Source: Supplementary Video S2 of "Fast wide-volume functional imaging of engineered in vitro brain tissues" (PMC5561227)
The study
The authors grow primary neurons from embryonic day 18 rat brains in three dimensions inside a soft, transparent alginate hydrogel, and develop optical and analysis methods to record the calcium activity of these networks over weeks in culture.

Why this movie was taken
It is part of the basic description of the 3D cultures, made with a conventional wide-field microscope before the authors' own volume-imaging microscope is used. It shows a cortical culture at 26 days in vitro, infected with an adeno-associated virus to express the calcium sensor GCaMP6s (shown in grey, brighter when calcium rises). No drug or stimulus is mentioned for this recording. Single panel, 4x air objective, field of view about 2.4 x 1.8 mm; depth is not resolved. The paper gives a frame rate of 20 Hz, but the printed clock runs from 0.0 to 871.5 s over 416 frames, so frames in this file are about 2.1 s apart on average. Scale bar 350 µm (from the matching figure).

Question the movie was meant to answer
Does calcium fluorescence in the culture change over time, and if so, where in the field and when?

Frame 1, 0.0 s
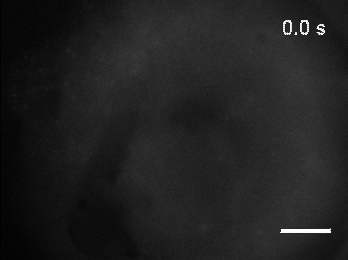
Cortical neurons from embryonic rat brain have spent 26 days suspended in a soft alginate gel, extending axons and dendrites through its depth. In cultures of this kind, neurons form excitatory and inhibitory synapses, and glia usually accompany them. When a neuron fires, voltage-gated channels and, at synapses, NMDA receptors admit calcium; pumps and exchangers then clear it. GCaMP6s brightens as it binds that calcium and fades over a second or more, so it reports bursts of spikes rather than single ones. Recurrent excitation in dissociated cortical networks often recruits many cells into spontaneous bursts, which end as synapses depress and neurons adapt. With no stimulus mentioned, the recording asks whether this network generates calcium changes by itself, and whether they are local or shared.

The culture now appears to be near resting calcium: GCaMP6s gives only a low, diffuse glow, as expected from neurons and neurites stacked above and below focus. A few faint points toward one edge are probably individual cell bodies. The darker patches probably hold fewer expressing cells or less tissue, although uneven illumination could contribute. One frame cannot distinguish a silent network from a pause between bursts; that needs each region's later signal.

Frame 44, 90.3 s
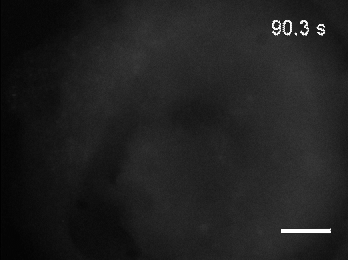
The network settles to its resting calcium level and stays there. Over the first 40 s GCaMP6s falls by only 2-3% in the left flank of the central mass, the right rim and the upper region, then holds flat to 90.3 s with no shared rise. The darker patches keep their shape, as expected if they reflect fixed differences in tissue, expression or illumination rather than activity.

The early fall is not uniform. It is clearest in the left flank, in a few somata near the sparse left edge and in a cell at the right edge of the central dark patch, and then it stops. Bleaching would be expected to continue and to follow overall brightness, so these cells were probably clearing the last calcium from a network event just before the recording began; that event itself was not seen.

The quiet does not show that synapses are missing. Cultured cortical networks can stay silent for tens of seconds between bursts (PMC3795681), so this may simply be a pause.

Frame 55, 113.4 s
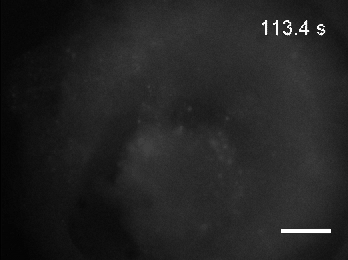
The network breaks its silence with a spontaneous calcium event shared by many cells. From 92.4 s GCaMP6s brightens most strongly in the left flank of the central mass, by about 80%, together with cell bodies above it and a cluster on the mass's right side. The upper region and right rim rise at the same time, but by only 25-30%. So fast a rise across the culture fits a synaptically driven burst, and the 2 s sampling cannot show where it began.

The left flank peaks around 97-101 s, then loses half its rise in about 13 s and is still above rest at 113.4 s. This decay outlasts a single GCaMP6s transient, so neurons probably kept firing or cleared a large calcium load slowly.

Recruitment is not uniform: somata in the right cluster stand out more as the left dims, which falling haze could partly explain. A cell within the dark central patch is different. It separates from its surroundings slowly from about 97 s and holds its brightness while they dim, so its calcium rises later or lasts longer than its neighbours'. It may be a neuron firing late, or a glial cell if glia express the sensor.

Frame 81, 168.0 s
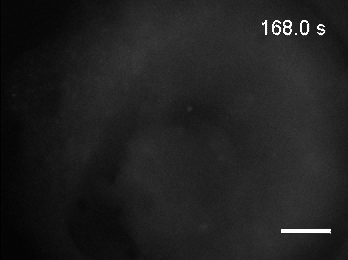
The network returns to near rest as neurons stop bursting and clear calcium. GCaMP6s in the left flank falls close to background by about 132 s, while somata in the right cluster fade more gradually and are barely distinguishable by 150-160 s. A tail of tens of seconds is too slow for the sensor alone. Low-rate firing may have continued, or mitochondria may have slowly released calcium taken up during the burst; this recording cannot separate them. Synaptic depression and adaptation probably helped end the burst.

The cell within the dark central patch runs on a different clock: its calcium keeps rising while the network recovers, peaks around 130-134 s, some 40 s after the burst began, and has fallen by only about a third at 168 s. Its neighbour at the patch's right edge peaked with the burst and is mostly recovered by about 140 s. Falling haze cannot make a cell brighten, so this is a delayed response. It may come from a neuron that fires late or handles calcium poorly; a glial cell releasing calcium from internal stores would also be slow, although astrocytes elsewhere lag by several seconds (PMC7378834), less than seen here.

No second shared rise occurs before 168 s.

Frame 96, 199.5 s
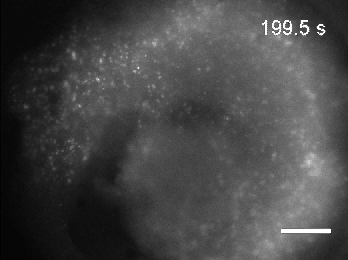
The network fires a second spontaneous burst, recruiting far more of the culture than the first. At 170.1 s GCaMP6s is already raised across nearly the whole 2 mm field, and in the right rim and upper region it more than quadruples by the peak. The upper region and upper right rim are furthest into their rise at that moment, while the far left and the lower part of the mass lag by roughly a second. This suggests that the burst spread from the upper arc, although 2 s sampling and differing cell kinetics leave the origin unproved. Such wide recruitment fits recurrent excitation spreading through synapses that recovered during the roughly 78 s since the first burst's onset.

Calcium keeps climbing to about 176-179 s in the right rim and left cell bodies, probably through continued firing, then falls gradually and is still well above rest at 199.5 s. Left somata stand out increasingly as the diffuse glow fades; thin neurites may clear calcium faster than cell bodies, though less out-of-focus haze also helps.

The sparse left edge holds many cells that were simply dim at rest. The lower-left gap stays dark even at the peak, so it probably contains few expressing cells, whereas the central dark patch contains several responsive ones.

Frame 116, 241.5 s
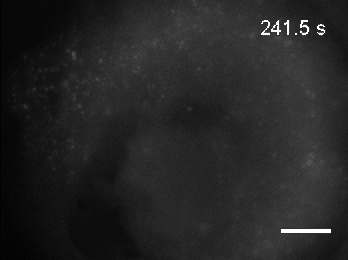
The network is winding down from its second burst, and its neurons are clearing calcium faster than any remaining firing brings it in. GCaMP6s falls together across the central mass, right rim and left region, losing half its rise in roughly 20 s and then slowing. The glow is low but some cells remain above rest at 241.5 s, about 70 s after onset. This tail again far outlasts the sensor's own decay; the wider burst probably left a larger calcium load, or weak firing continued. No region as a whole rebounds.

Cells recover at different rates. Many bright somata in the inner left region fade into the background by about 235 s, whereas those at the far left edge dim much less and stay distinct. Little haze covers that edge, so clearing haze alone explains this poorly; firing, calcium handling or sensor level may differ.

The cell in the central dark patch again goes its own way. Between about 198 and 212 s it becomes roughly twice as distinct, holding its brightness while everything around it dims, and then declines slowly. Its calcium thus lags again, by some 40 s after the second burst began. This repetition suggests a stable property of that cell, but does not identify its type.

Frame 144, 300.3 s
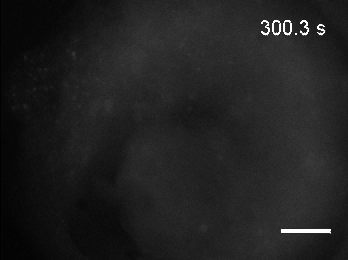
A small group of cells raises its calcium without the rest of the network, while most neurons finish recovering from the second burst. From 243.6 s GCaMP6s brightens in several broad, soft patches along the inner left region and toward the top of the central dark patch, spread over about 0.9 mm. All begin within about 2 s of one another and climb to a peak around 252-256 s. They then fade slowly, and several, most clearly one near the inner left, are still faintly raised at 300.3 s.

Each patch is far wider than a soma, so it is probably an out-of-focus cell or a small cluster. Their nearly simultaneous start over so long a distance fits a shared synaptic input that failed to recruit the wider network, and argues against a slow wave passing from cell to cell. The rise over some 10 s and the long decay would still suit astrocytes, if they express the sensor; the movie cannot decide.

Elsewhere, somata in the right rim and upper region fade into a near-resting glow by about 281-290 s. The long-lasting cell in the central dark patch has nearly faded too, so it does recover, only slowly. Far-left somata dim but remain distinct.

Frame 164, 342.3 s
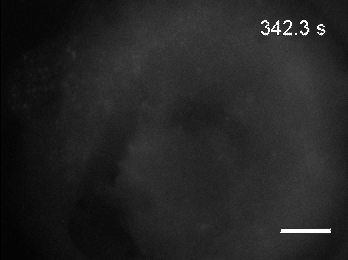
The network begins to raise its calcium again after a long rest. From 300.3 to 336.0 s it stays near baseline while the soft inner-left patch fades slowly; then, between 336.0 and 342.3 s, GCaMP6s brightens modestly along the left flank of the central mass, in the upper region and in the right rim, and a few somata emerge at the right edge of the central dark patch. Distant regions rising together suggest the start of a third spontaneous burst, although the rise is still small.

Far-left somata do not join in; they are fainter than at 300.3 s. That argues against brighter illumination and suggests these cells are not yet recruited, or only weakly.

The rise comes about 170 s after the second burst began, against roughly 75 s between the first two. A wider burst may leave deeper synaptic depression and adaptation that take longer to recover, but two intervals cannot establish this, and bursts are often irregular in such cultures.

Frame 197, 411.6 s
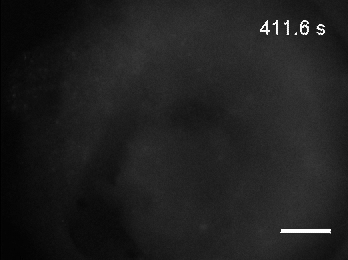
The network's third shared event stays small and subsides: neurons admit a little extra calcium and then clear it, without fully recruiting the culture. GCaMP6s in the right rim and upper region peaks at about 344-346 s, some 20-25% above rest, and has lost about half of that rise by 355 s. The left flank of the central mass loses its rise more slowly, keeping a soft patch at 365 s before fading by about 378-388 s. A brief brightening near 355 s also appears in the empty corner of the field, so it is background light rather than renewed firing.

The left flank also responded most strongly in the first burst, so it may hold densely connected or strongly expressing cells. Far-left somata as a group never brighten and are fainter by 411.6 s, still clearing calcium from the second burst, so they were mostly not recruited.

This is a weak event in its own right. Because it followed the longest rest so far, recovery time alone does not set event size. Probably fewer neurons fired, or each fired fewer spikes, perhaps because inhibition or lingering adaptation limited the spread. The network then stays near rest to 411.6 s.

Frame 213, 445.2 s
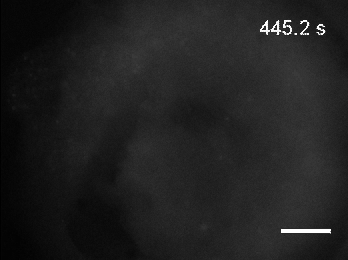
The network produces a fourth shared event, again weak: between 417.9 and 422.1 s GCaMP6s rises slightly in the right rim, upper region and left flank of the central mass. It stays raised to about 428 s, then declines, and the diffuse glow is close to rest by 445.2 s. Far-left somata show no clear response, so the same regions as last time were recruited, probably through the same connections.

A cell at the right edge of the central dark patch brightens with the event but is clearest around 428–435 s and remains faintly visible at 445.2 s, outlasting the rim's glow. It may keep firing longer or clear calcium more slowly.

This event begins roughly 80 s after the third, close to the first interval. The local event near 246 s falls about midway through the long gap, so it may have been a failed burst within a loose 75–95 s rhythm. If so, that gap need not mean slower recovery after the wide burst, as I suggested earlier; four shared events are too few to be sure.

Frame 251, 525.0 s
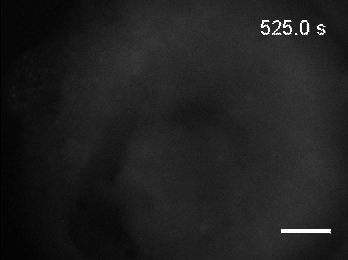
The network rests for the whole interval: after the fourth event, its neurons hold calcium near baseline, and GCaMP6s shows no shared rise in the right rim, upper region or left flank of the central mass. The cell at the right edge of the central dark patch completes its recovery, fading into the background by about 458 s, so its slower decay lasted only tens of seconds. Some far-left somata remain faintly distinct but are weaker by 525.0 s. They have been fading ever more slowly since the second burst, which fits slow calcium clearance there, although bleaching could add to it.

About 105 s have passed since the fourth event began, and none occurs at the time expected from the loose 75-95 s rhythm I proposed. This counts against a regular clock. More probably, bursts start irregularly, when chance firing in a recovered network recruits enough cells. A weak preceding event did not guarantee a quick return, so burst size alone does not set the pause.

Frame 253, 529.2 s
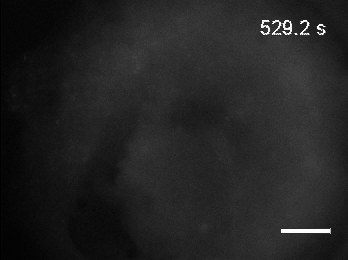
The network ends its rest with a fifth shared calcium event, again weak so far. By 527.1 s GCaMP6s has already risen in the right rim, upper region, inner left region and left flank of the central mass, and it climbs further to 529.2 s, when a few inner-left somata emerge. The right rim and the left side start together within the 2 s sampling, so no origin or direction can be read. Probably chance firing again recruited recurrent excitatory connections across the culture.

The cell at the right edge of the central dark patch is faint at 527.1 s and clearer at 529.2 s, so its participation recurs as in the third and fourth events. Far-left somata do not brighten, which argues against a change in illumination and suggests they are again weakly recruited or not recruited at all.

This onset comes about 107 s after the fourth event's, further supporting irregular initiation over the 75-95 s rhythm I once proposed. Whether it grows into a wide burst is not yet clear.

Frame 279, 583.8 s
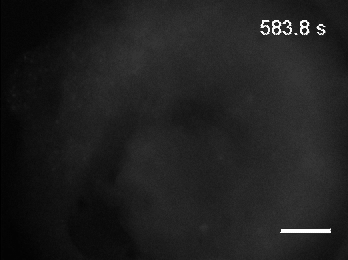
The network's fifth event stays weak and subsides as neurons stop firing strongly and clear calcium. GCaMP6s in the right rim peaks around 529-531 s and is falling by 537.6 s, while the left flank of the central mass peaks only around 533 s and is still bright, with a few cells raised along the right side of the mass. Most of this fades by about 556 s, and the diffuse glow is at rest by 583.8 s. As in the third event, the left flank outlasts the rim, perhaps because its neurons fire longer or clear calcium more slowly.

Individual cells keep different timing. The cell at the right edge of the central dark patch again decays somewhat more slowly than the rim, keeping about half its small rise until roughly 548 s, as in the fourth event. Two small spots inside the central mass, probably somata, show through as the haze clears, but they were equally distinct during earlier rests. Their steady signal suggests high resting calcium or sensor level rather than recovery from this event.

Far-left somata show no recruitment.

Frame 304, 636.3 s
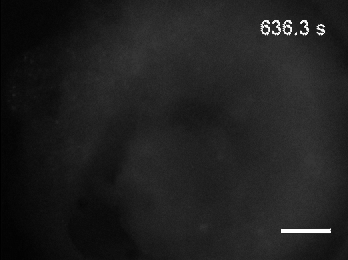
The network produces a sixth shared event, as large as the fifth, then returns to rest. GCaMP6s starts to rise at 585.9 s and peaks at 588-590 s, about 20% above rest in the upper region and the left flank of the central mass and 13-17% in the right rim. It loses half of this in about 8 s and is close to rest by 611 s. The rise falls in the regions recruited by the three previous weak events, with the left flank again prominent, which marks it as a small network burst rather than a lamp fluctuation. Most far-left somata again show no clear recruitment, although one at the upper left brightens.

This onset comes about 59 s after the fifth event's, the shortest gap between shared events so far, which fits irregular initiation. Neurons still partly depressed or adapted could explain its small size, though earlier long rests also ended in weak events. Its decay is slightly faster than that of the earlier weak events, as if firing stopped sooner.

The spots inside the central mass keep their resting brightness to 636.3 s, which fits cells with high resting calcium or sensor level.

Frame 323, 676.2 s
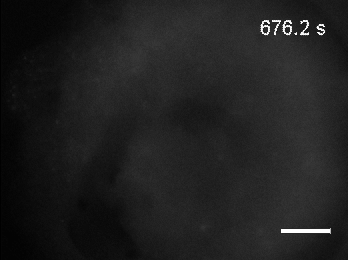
The network fires a seventh shared event almost at once, the weakest so far, and then rests. GCaMP6s rises from 638.4 s and peaks at 640.5 s, by about 10% in the left flank of the central mass and 5-7% in the right rim, upper region and mass interior. It loses half of this within 4-8 s and is near rest by about 660 s. The same regions respond as in the earlier weak events, with the left flank again strongest for its resting level, while far-left somata do not change. A small, brief burst through the same recurrent connections is therefore likely, rather than a lamp fluctuation.

It begins only about 52 s after the sixth event, so the pauses have shortened over the last three events while the events have not grown. Neurons still partly depressed or adapted may have limited this one, and fewer spikes per cell would explain the quick recovery.

A small spot low in the central mass, probably a soma, keeps nearly the same brightness through the event, which fits a high resting calcium or sensor level. Calcium is near rest to the end of the interval, apart from a barely detectable lift in the upper region at 676.2 s.

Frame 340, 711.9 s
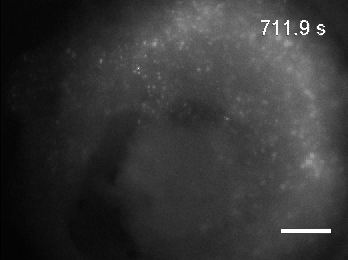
The network ends a short rest with its eighth shared event, a strong burst that recruits far more cells than the previous five. At 678.3 s GCaMP6s surges in the upper region and upper right rim, then spreads: the lower right rim reaches half its rise about 2-3 s after the upper arc, and many somata emerge around the central dark patch. Chance firing in or near the upper arc probably ignited recurrent excitation, which took seconds to engage the lower rim, although its exact starting point is not resolved.

Recruitment is uneven. The upper right rim is brightest around 688.8 s, while the lower right rim and its cell cluster peak only around 695 s and stay bright as their surroundings fade. Those cells join later and may also keep firing longer or clear calcium more slowly. The outermost far-left somata respond only slightly, far less than in the second burst.

By 711.9 s the diffuse glow has fallen well below its peak, but many somata remain raised.

This burst starts only about 40 s after the weak seventh event, the shortest pause so far, whereas longer rests preceded weak ones. Pause length therefore does not set burst size; how far excitation spreads probably matters more. In other cortical cultures bursts can also come in trains and grow within them (PMC1420316), and the four shortening gaps may be such a train.

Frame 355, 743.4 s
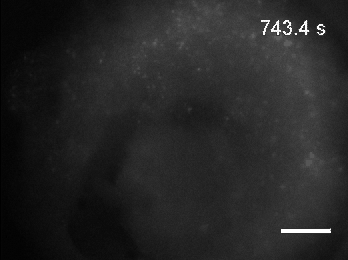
The network is winding down from its strong eighth burst, its neurons removing calcium faster than any remaining firing admits it. GCaMP6s falls together across the right rim, upper region and central mass, without a rebound, and many somata around the central dark patch fade toward the background. Some cells remain raised at 743.4 s, over 60 s after onset, so this burst leaves the same kind of long tail as the first two, probably from a large calcium load or continued weak firing.

Recovery again differs between cells. The lower right-rim cluster dims but stays distinct, while the cell at the dark patch's right edge becomes faint. A cell inside that patch, indistinguishable from its surroundings just before 710 s, brightens from about 712 s as they dim and peaks around 724-737 s. It is apparently the same cell as after the first two bursts, and again it answers some 30-50 s after the network. Such a late start cannot be slow clearance alone; late firing or slow release from internal stores are possible. It did not respond to the weak events, so it may need wide or strong recruitment; its type remains unknown. Far-left somata hold their faint signal while the rest fades, suggesting slower clearance or a higher resting signal there.

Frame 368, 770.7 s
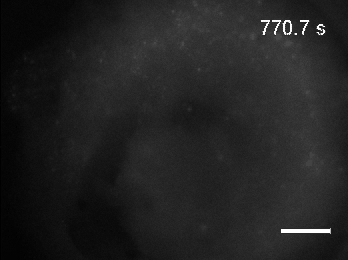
The network completes most of its recovery from the eighth burst: its neurons keep lowering calcium without a new shared event. GCaMP6s declines slowly along the right rim and upper region, and somata there and around the central dark patch merge into the background. Some stay faintly raised at 770.7 s, about 90 s after onset. The decline is now shallow, as expected if calcium pumps and exchangers are removing the last of the load, perhaps against slow mitochondrial release or sparse firing.

The lower right-rim cluster and the slow cell inside the dark patch both dim but remain visible, so that cell is recovering again. Far-left somata hold their signal, without a distinct rise. One of the spots within the central mass, faintly visible at every earlier rest, brightens a little from about 764 s while its surroundings hardly change. It may be one cell raising calcium alone, but the change is too small to call local network activity.

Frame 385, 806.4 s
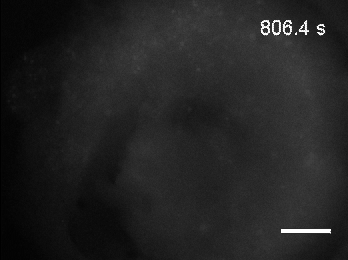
The network nears its resting calcium after the eighth burst, and a ninth shared event begins at the very end. Up to about 802 s, its neurons keep removing the last of the load. Somata along the upper region and right rim merge into the diffuse glow, the lower right-rim cluster softens into a faint patch, and the slow cell inside the dark patch fades, though it is still above its own baseline. The spot in the central mass dims again by about 790 s, so any calcium rise there was brief and local.

At 804.3 s GCaMP6s turns upward, and by 806.4 s it is about 11% higher in the left flank of the central mass, with rises of 5-8% in the right rim, upper region and inner left region. These sites joined the earlier weak events, and far-left somata show no clear response, so the same connections probably recruited a small burst again. It starts about 126 s after the eighth burst, at a time when the upper region had not fully cleared that burst's calcium.

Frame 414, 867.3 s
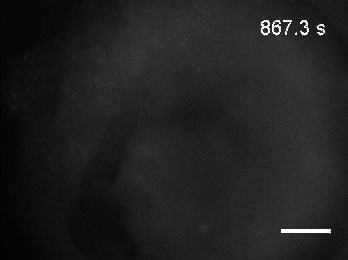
The network's ninth shared event peaks as a weak burst and subsides, and calcium settles to rest. GCaMP6s is highest at 808.5-810.6 s, about 13% above rest in the left flank of the central mass and about 8% up in the right rim and upper region. The rim and upper region lose half of this within about 6 s, leaving only the slow tail of the eighth burst, while somata in the upper region and the lower right-rim cluster merge into the haze. The left flank keeps half its rise for about 17 s, as a soft local patch that outlasts everything else, as in the third and fifth events. Its neurons may fire longer or clear calcium more slowly.

The slow cell inside the dark patch continues to fade, is still detectable at about 836 s and is almost lost by 867.3 s. Its recovery from the eighth burst therefore takes well over 100 s, and the weak ninth event does not visibly reactivate it. Far-left somata and the spot low in the central mass persist as their surroundings dim, again suggesting a high resting calcium or sensor level.

Over the recording, this unstimulated network thus alternates irregular shared events of very different reach with rests of very different length, while individual cells recover at their own pace.

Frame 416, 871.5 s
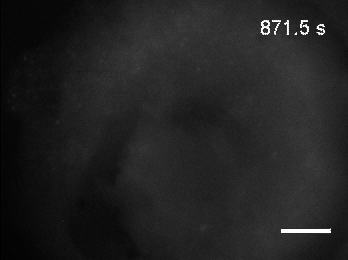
The network starts a tenth shared event, again weak, just as the recording ends. At 869.4 s GCaMP6s steps up together in the left flank of the central mass, the right rim and the upper region, and by 871.5 s it stands about 11% above rest in the flank and 7-8% in the rim and upper region. The lower right-rim cluster and a few somata in the upper left become a little more distinct, and the cell at the right edge of the central dark patch is faintly discernible. These sites joined the earlier weak events, with the flank again strongest, so the same recurrent connections are probably recruiting them again. Far-left somata show no clear brightening, which argues against a uniform increase in illumination.

The rise spans only two moments, and all regions start together within the 2 s sampling, so no origin can be read. It begins about 190 s after the eighth burst and 65 s after the ninth event. It is already about as large as the ninth was at the same stage; whether it would have grown or subsided remains unknown.

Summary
Rat cortical neurons in this alginate gel form a network that raises its calcium repeatedly without any stimulus. The fast, shared rises fit recurrent synaptic excitation, which in other cultures ends as synapses depress and neurons adapt (PMC3795681); pumps and exchangers then clear the calcium. GCaMP6s stays near rest until 90.3 s, apart from the tail of a probable event before the recording. Ten shared events follow. The first, from 92.4 s, is strongest in the left flank of the central mass. The second, from 170.1 s, recruits nearly the whole field. Soft patches brighten locally from 243.6 s. Weak events begin at about 340, 420, 527, 586 and 638 s, in the right rim, upper region and left flank. A strong eighth burst begins at 678.3 s in the upper arc and reaches the lower right rim 2-3 s later, with many somata still raised at 711.9 s. Two more weak events begin at about 804 and 869 s, the last cut off by the end of the recording. Onsets are 40 to 170 s apart, irregularly. Weak events lose half their rise in about 4-17 s, and strong bursts leave calcium raised for over a minute.

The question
Yes: calcium fluorescence changes over time, clearly in the strong bursts and well above noise in the weak ones. Between 0.0 s and 525.0 s, both near rest, the network has burst and recovered; at 241.5 s, somata in the left and upper regions are still raised. At 711.9 s, the signal is high in the upper region, right rim and somata around the central dark patch, but low at the far left. The lower-left gap stays dark throughout.

The answer on place and time is only partial. Sampling about every 2 s hides most origins, although the eighth burst, and less surely the second, engage the upper arc before other regions. Depth is unresolved. Synaptic causation is inferred, since nothing was blocked.

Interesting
First, burst reach varies: nearly all far-left somata respond strongly in the second burst, but under a third respond, weakly, in the eighth. The left flank, by contrast, joins every event. The far-left cells may form a weakly coupled subnetwork. I am confident of the difference, less of its cause. Faster volume imaging, local stimulation and partial blockade of inhibition could test coupling.

Second, a cell inside the central dark patch raises its calcium 30-50 s after the onset of the first, second and eighth bursts, then recovers over 100 s or so. It could be a neuron firing late, a stressed cell or an astrocyte. The delay is secure, although its identity across bursts is inferred from position. Patch recording, or post hoc staining for NeuN and GFAP, could identify it.

Third, soft patches over 0.9 mm brighten within about 2 s of each other from 243.6 s, without the wider network, and fade over tens of seconds. Their near-simultaneous start favours shared synaptic input, a failed burst, over a slow glial wave; I am confident it is local, unsure of its source. Cell-type-specific sensors, with tetrodotoxin or glutamate-receptor blockers, could separate these.

